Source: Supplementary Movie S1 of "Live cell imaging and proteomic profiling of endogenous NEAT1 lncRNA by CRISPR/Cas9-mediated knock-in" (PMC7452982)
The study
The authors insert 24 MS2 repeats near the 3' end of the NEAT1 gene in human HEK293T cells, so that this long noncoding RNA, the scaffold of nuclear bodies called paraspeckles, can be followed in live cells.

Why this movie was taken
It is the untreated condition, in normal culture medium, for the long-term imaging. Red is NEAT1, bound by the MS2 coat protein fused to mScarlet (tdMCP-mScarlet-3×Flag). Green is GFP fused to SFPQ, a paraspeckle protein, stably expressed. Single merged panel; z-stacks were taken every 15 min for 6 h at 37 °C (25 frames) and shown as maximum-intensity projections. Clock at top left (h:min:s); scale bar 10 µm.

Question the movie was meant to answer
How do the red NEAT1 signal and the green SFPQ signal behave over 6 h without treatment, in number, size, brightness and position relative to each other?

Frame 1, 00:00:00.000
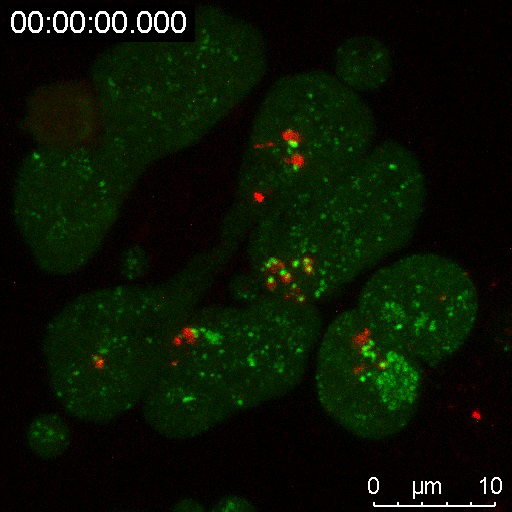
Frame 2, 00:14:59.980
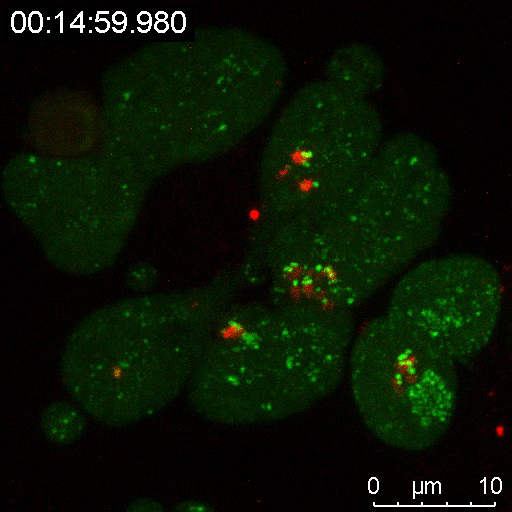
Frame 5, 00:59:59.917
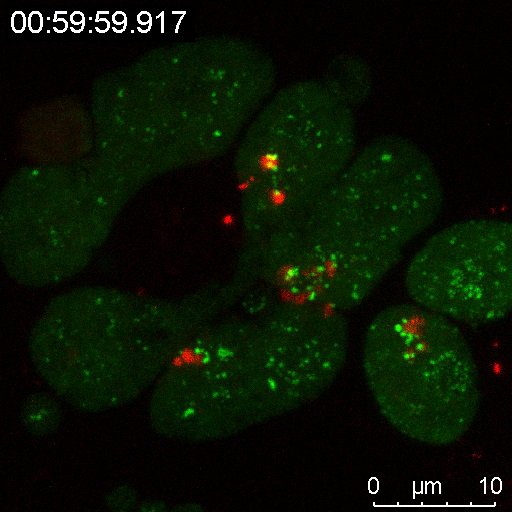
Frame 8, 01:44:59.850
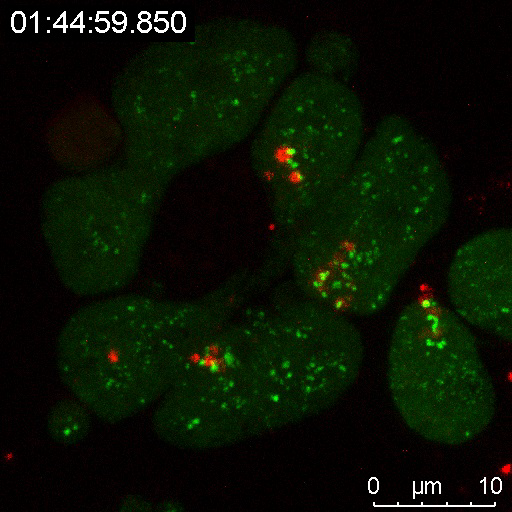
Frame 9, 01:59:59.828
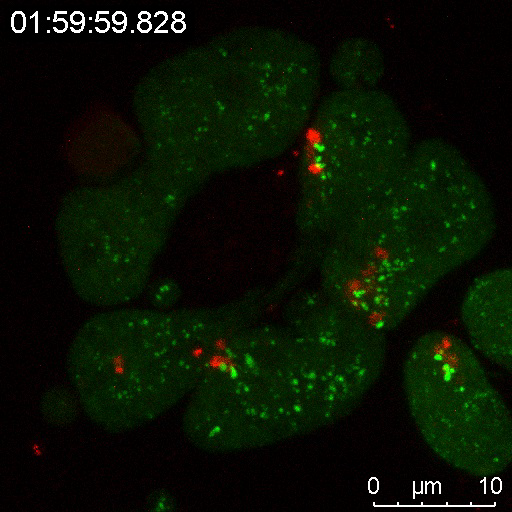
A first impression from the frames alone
Large granular SFPQ assemblies, almost free of NEAT1, disperse in two adjacent nuclei on similar but offset schedules. Seen: at the start both nuclei hold a field of fine SFPQ granules several micrometres across, dense in the lower and looser in the upper. The lower one thins through frames 3-8. The upper one is densest near frame 3, then loosens as it drifts toward the field edge. NEAT1 in the lower nucleus persists beside its assembly without entering it. No other nucleus in the field has such a structure. Known: NEAT1 is required for canonical paraspeckles, so this is not an ordinary one. Inference: it may be a transient SFPQ compartment, for example perinucleolar or a post-mitotic reassembly intermediate, shared by two nuclei in the same cell-cycle state. Overexpressed GFP-SFPQ condensing is the main alternative, since both nuclei are also brighter in SFPQ.

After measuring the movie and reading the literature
SFPQ leaves a nucleolus-like region in one nucleus
In one of about eight nuclei in an untreated field of human cells, a granular cluster of the paraspeckle protein SFPQ about 4 µm wide fades within about 75–90 minutes, probably leaving a nucleolus; its form resembles what the same paper provokes with the drug camptothecin, but no nucleolar marker was imaged and the cause is untested.

What is missing comes first: no nucleolar marker, no second untreated movie, and no gap-free tracking from the SFPQ field to the later hole. The claim rests on one nucleus of about eight.

SFPQ is an RNA-binding protein of paraspeckles, which are built on NEAT1. In this untreated movie the lower of two touching nuclei starts with a dense field of SFPQ granules about 4 µm wide, beside but outside its NEAT1 cluster. Its SFPQ is 2.0 times the nuclear median at the start, 1.5 at 45 min, 1.1 at 75 min; the area above 1.5x median falls from 12.7 to 0.1 µm² by 105 min. Nucleoplasm and dim nuclei keep their level, and SFPQ beside NEAT1 in the same nucleus stays bright, though its mean varies. Overlap is excluded once the two nuclei part.

The upper nucleus does not repeat this. Its looser field peaks at 1.6 times median, no more than the best regions of ordinary nuclei (1.65), is then cut by the edge, and granules regroup there later. The first reader's shared, offset schedule is not established.

As the lower field thins it becomes a net over a darker background, and in frames 13-16 a round SFPQ-poor hole sits at a compatible position. An automatic darkest-point search did not find the hole earlier. Fields of the same look form in 11 of 11 measured nuclei under camptothecin, and two tracked ones fade over hours after washout; the authors call these nucleolar. I infer, at about 75%, that SFPQ was on or in a nucleolus and left it.

The cause is untested. Mild stress rests on resemblance alone, and this field is weaker than the drug's and spares NEAT1. Recent division fits the pair, their equal brightness and a thin thread, but no mitosis is seen and NEAT1 differs between them. High GFP-SFPQ may predispose, yet its level is steady as the field goes.

The paper prints these frames in Fig. 5A, field visible, without comment in the passages I read, and reports the drug-induced, reversible form. Others show nucleolar NONO with SFPQ co-stained after etoposide, and FUS after camptothecin. What is new is small: a drug-free example in one nucleus, with NEAT1 clusters persisting, and a caution that an untreated control can hold a nucleus resembling treated ones.

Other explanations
1. Recent division (early-G1 sisters), about 25%. For: two touching nuclei with equal GFP-SFPQ (44-46) and a thin green thread that seems to join them in frames 13-14. Against: no mitosis seen; large NEAT1 clusters in the lower nucleus, almost none in the upper; the thread may be a retraction fibre. Nuclear growth could not be measured. 
2. High GFP-SFPQ alone, about 20%. For: these two nuclei are about 1.5x brighter than the dim ones, and endogenous SFPQ was not imaged live. Against: level stays 42-45 while the field goes. It may predispose. 
3. An SFPQ body unrelated to the nucleolus, about 20%: cannot be excluded without a marker; would not predict the hole. 
4. Accidental drug exposure, about 5%: only this nucleus clearly affected. 
5. Focus, bleaching, display or overlap, about 5%: controls in checks. 
Causes (1, 2, 4 and stress) can overlap, so these do not sum to 100%.

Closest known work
Nearest: PMC7452982 (source; opened, passages and figures). Same cells and reporter, nucleolar SFPQ after camptothecin, reversed by washout. What is left as new: a similar field without drug, in 1 nucleus, clearing while NEAT1 clusters persist. 
PMC11014278 (opened, passages): etoposide moves NONO to nucleoli; SFPQ and PSPC1 co-stained with NPM1. Drug, U2OS. 
PMC9207311 (opened, passages): NONO nucleolar in 30-50% of etoposide-treated cells, nucleoplasmic in unperturbed ones. 
PMC6391683 (opened, passages): GFP-FUS moves to nucleoli after camptothecin; its abstract says rapidly and reversibly. 
PMC11053584 (opened, passages): HEK293T under sorbitol; NONO/SFPQ condensates resolve on recovery. 
PMC5348036: search abstract only. 
Recalled, not opened: Fox 2005 (PSPC1 at perinucleolar caps in telophase daughters) and Shav-Tal 2005; my searches did not return them, and Fox 2005 could make the division rival already known.

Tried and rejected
Watershed of all nuclei merged the dim ones and cut the bright one. Threshold outline of the lower nucleus leaked in frames 1-4 and failed in 13-14, so nuclear area and total intensity are unusable; its darkest-point values (0.80-0.92 of median in frames 1-12) lay outside the field and do not support the hole there. Whole-field search was contaminated by edges between bright and dim nuclei. Washout tracking with one disc drifts: scale of hours only. Camptothecin enrichment did not mask NEAT1 sites. Nucleoplasm median does not rise as the field goes, so where the SFPQ goes is unknown. First script failed on import.

